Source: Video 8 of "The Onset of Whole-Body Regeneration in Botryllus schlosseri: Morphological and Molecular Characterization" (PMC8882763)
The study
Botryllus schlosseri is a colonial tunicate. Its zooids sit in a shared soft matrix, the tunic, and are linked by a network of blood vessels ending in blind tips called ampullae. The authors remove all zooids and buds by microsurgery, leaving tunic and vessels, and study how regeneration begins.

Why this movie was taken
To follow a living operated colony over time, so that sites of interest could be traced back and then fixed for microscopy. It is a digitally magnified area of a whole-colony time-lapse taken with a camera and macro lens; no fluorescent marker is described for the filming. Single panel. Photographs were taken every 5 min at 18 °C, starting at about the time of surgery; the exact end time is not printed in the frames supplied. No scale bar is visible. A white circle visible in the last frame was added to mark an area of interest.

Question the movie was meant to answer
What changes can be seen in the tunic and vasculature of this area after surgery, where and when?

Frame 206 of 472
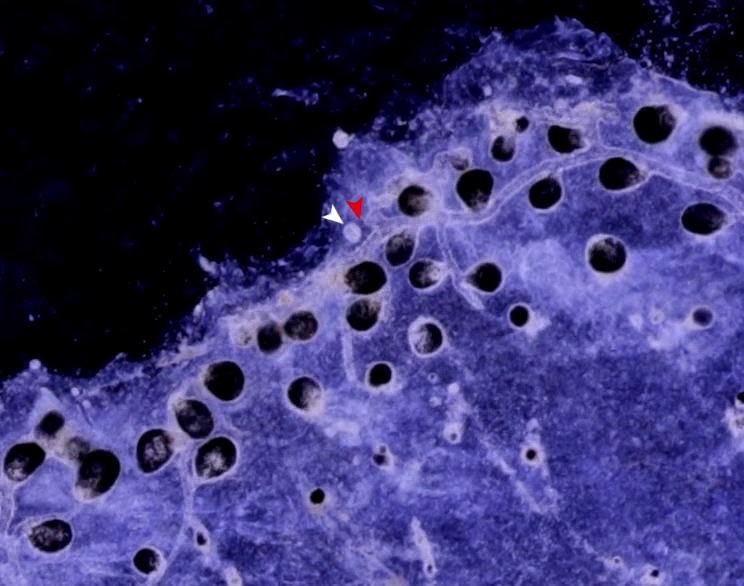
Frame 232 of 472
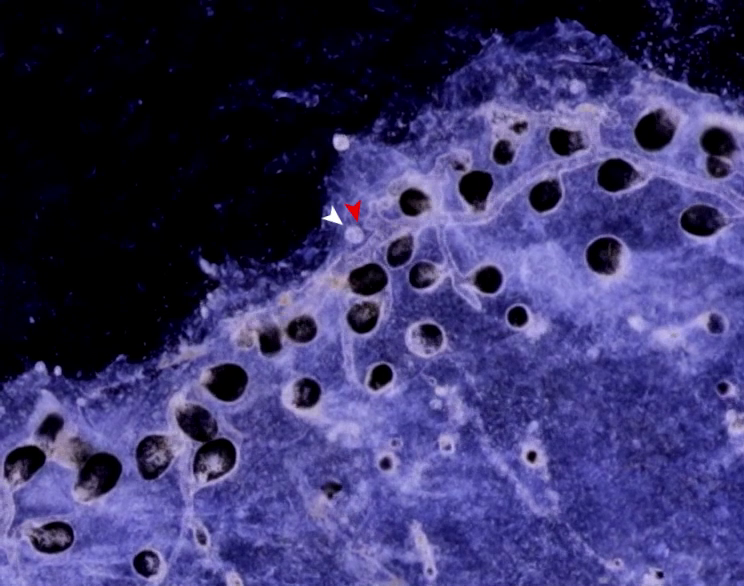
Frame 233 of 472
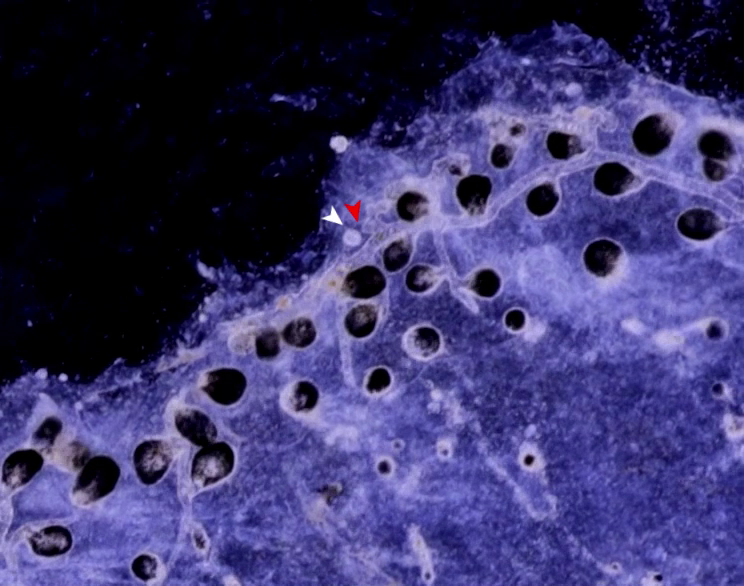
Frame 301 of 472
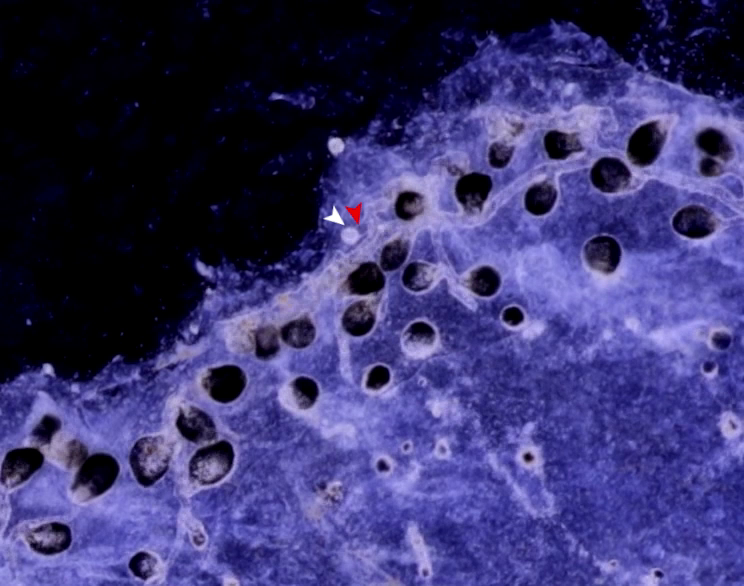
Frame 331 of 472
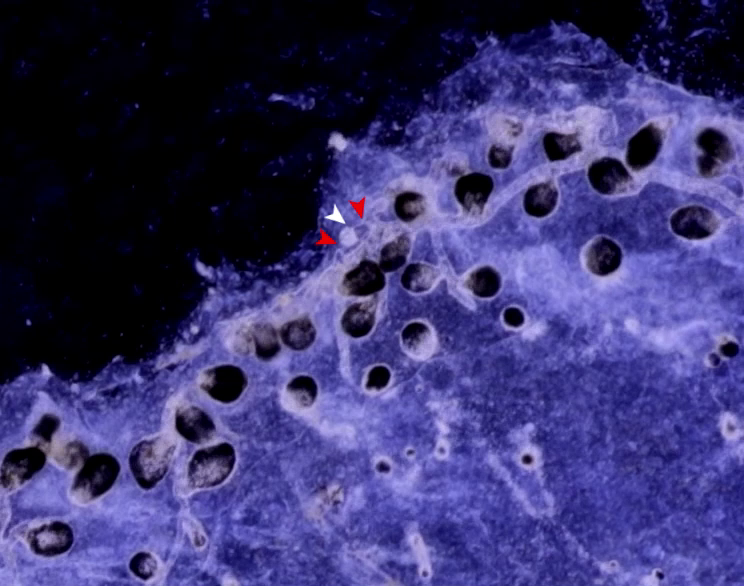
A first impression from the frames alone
Two stalkless ampullae turn for many hours in opposite directions. Seen: the pale cap of the large sac goes bottom, left, top, right and bottom again, about twice round, while its outline stays circular and nearly in place. The pale region of the second sac goes the other way. From the sampled frames the first full turn takes roughly frames 162-243. The second takes roughly 243-450, about 100 frames of which repeat single photographs, so it may be somewhat slower. Opposite senses in one colony argue against gravity, camera motion or tunic shear. Ampullae are known to contract, but I know of no description of sustained rotation of detached ampullae. Inference: the sealed epithelium crawls collectively and rolls the sac, or it drives the trapped cells around inside a fixed wall. Planar-polarised migration is known to rotate other closed epithelia, such as the Drosophila egg chamber and cultured acini.

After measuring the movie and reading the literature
Cut-off blood-vessel sacs slowly spin inside the tunic
In one operated sea-squirt colony, two of five apparently stalkless vessel tips that were tracked turned for many hours inside still jelly, one clockwise about twice and one anticlockwise about one and a quarter times; a third swung one way and then back, and what drives the turning is untested.

When the zooids of a Botryllus colony are removed, the vessels left in the tunic retract and break up. In this movie some ampullae lose their stalks and remain as round sacs. The first reader saw the pale caps of two of them go round in opposite directions. They do.

What is missing comes first. No wall cell or blood cell is marked, so the film cannot say directly whether the wall turns or only what is inside. My indirect test, asking whether the outer bulge travels with the cap, favoured wall turning in one of three sacs (B), was undecided in C, and went against it in A, where a bright stationary patch of tunic hides the edge. The other movies were inspected only as stills and offered no clear comparable sac.

I removed repeated photographs, corrected camera jumps and followed five apparently stalkless sacs. Two made at least a full turn: A clockwise by 750 degrees and B anticlockwise by 444 degrees, over 17.3 nominal hours. B paused and briefly swung back. C turned 113 degrees and then back by about 180. D and E were too uniformly dark to score. A's second turn took 105 photographs against 92 for its first. The figure's 40 h label means real periods may be longer.

Core, middle and rim turn at similar rates in A and B, and tunic farther out does not turn. In the band just outside the rim the rate is half or less, which may be blur between rim and tunic or a wall that lags. This measure includes the cap; fine texture alone agrees well in A and less well in B. Two stalked ampullae measured the same way had medians of 0 to 1.8 degrees per hour. Cap angle was reliable in only one of four stalked controls; three others look fixed in kymographs.

A's cap stayed nearly still until its stalk broke and then turned. C seemed to wait some time after detachment, so the stalk's role is suggestive only.

My best explanation is that the sealed epithelium crawls and rolls the sac (0.5). Contents driven inside a fixed wall remains a strong rival (0.37).

The source paper's searched text and Figure 2, which uses stills from this movie, do not mention it; several supplements were not opened. The nearest paper I opened describes the rotating Drosophila egg chamber, also a closed epithelium in still matrix. What is left as new is the tunicate vessel sac: two of five, in one colony, cause unknown. Severing ampullae on purpose and marking a few wall cells would settle it.

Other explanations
1. Packed contents are driven round inside a fixed wall (blood-cell crawling, wall contraction, cilia): 0.37. For: no wall cell is resolved, the rate falls by half or more just outside the rim in all 3 sacs (mixed rim and tunic), wall test passed in only 1 of 3, B's fine texture is less coherent, C reverses. Against: B's outline bulge travels -430 deg with the cap; hours per turn is slow for cilia (inference).
2. Passive recoil or pull from the broken stalk: 0.07. For: A starts as its stalk breaks; C's reversal could be tissue slack. Against: two turns over 17 h in A.
3. Tunic shear, gravity, lighting or camera: under 0.03. Against: opposite senses, 0 deg/h in tunic at 1.7-2.1 R around all 3 sacs, camera shifts corrected.
4. Settling or random drift of the pale patch: under 0.03 for A and B; not excluded for C, D, E.

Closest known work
Nearest opened: PMC12424739 (passages), Drosophila egg chamber: a closed epithelium rotates as a rigid body within stationary matrix, clockwise or anticlockwise, for about two days, 0.2 um/min at stage 1; it cites rotating cultured epithelial spheres and mammary organoids (not opened). Left as new: hours-long turning of vessel sacs in an injured tunicate; that the wall does the turning is not shown here.
PMC7477574 (passages): Botrylloides vascular regeneration, vessels regress and ampullae contract; no rotation in the returned passages.
PMC4173039 (opened, word search only): Botryllus vessel growth; no match for rotat, detach or isolated ampulla.
PMC9943890 (search opening only): rotating T84 epithelial colonies.
Botryllid searches gave no title or opening about rotating ampullae; paywalled older work was not reachable.

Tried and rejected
Camera motion, splices and frozen frames: present, corrected, and not the cause. Tunic shear: none at 1.7-2.1 R. Cap angle of weak-contrast stalked ampullae (att1-att3) jumps widely and fails as a control. Outline test: supports wall turning in B only, undecided in C, against in A but masked. One control tracker drifted onto another ampulla and was discarded (att_438,275; redone as att4). My first label of C as attached was wrong on close view. The 0.995 fit for A is of a cumulative angle and overstates steadiness: its rate varies.

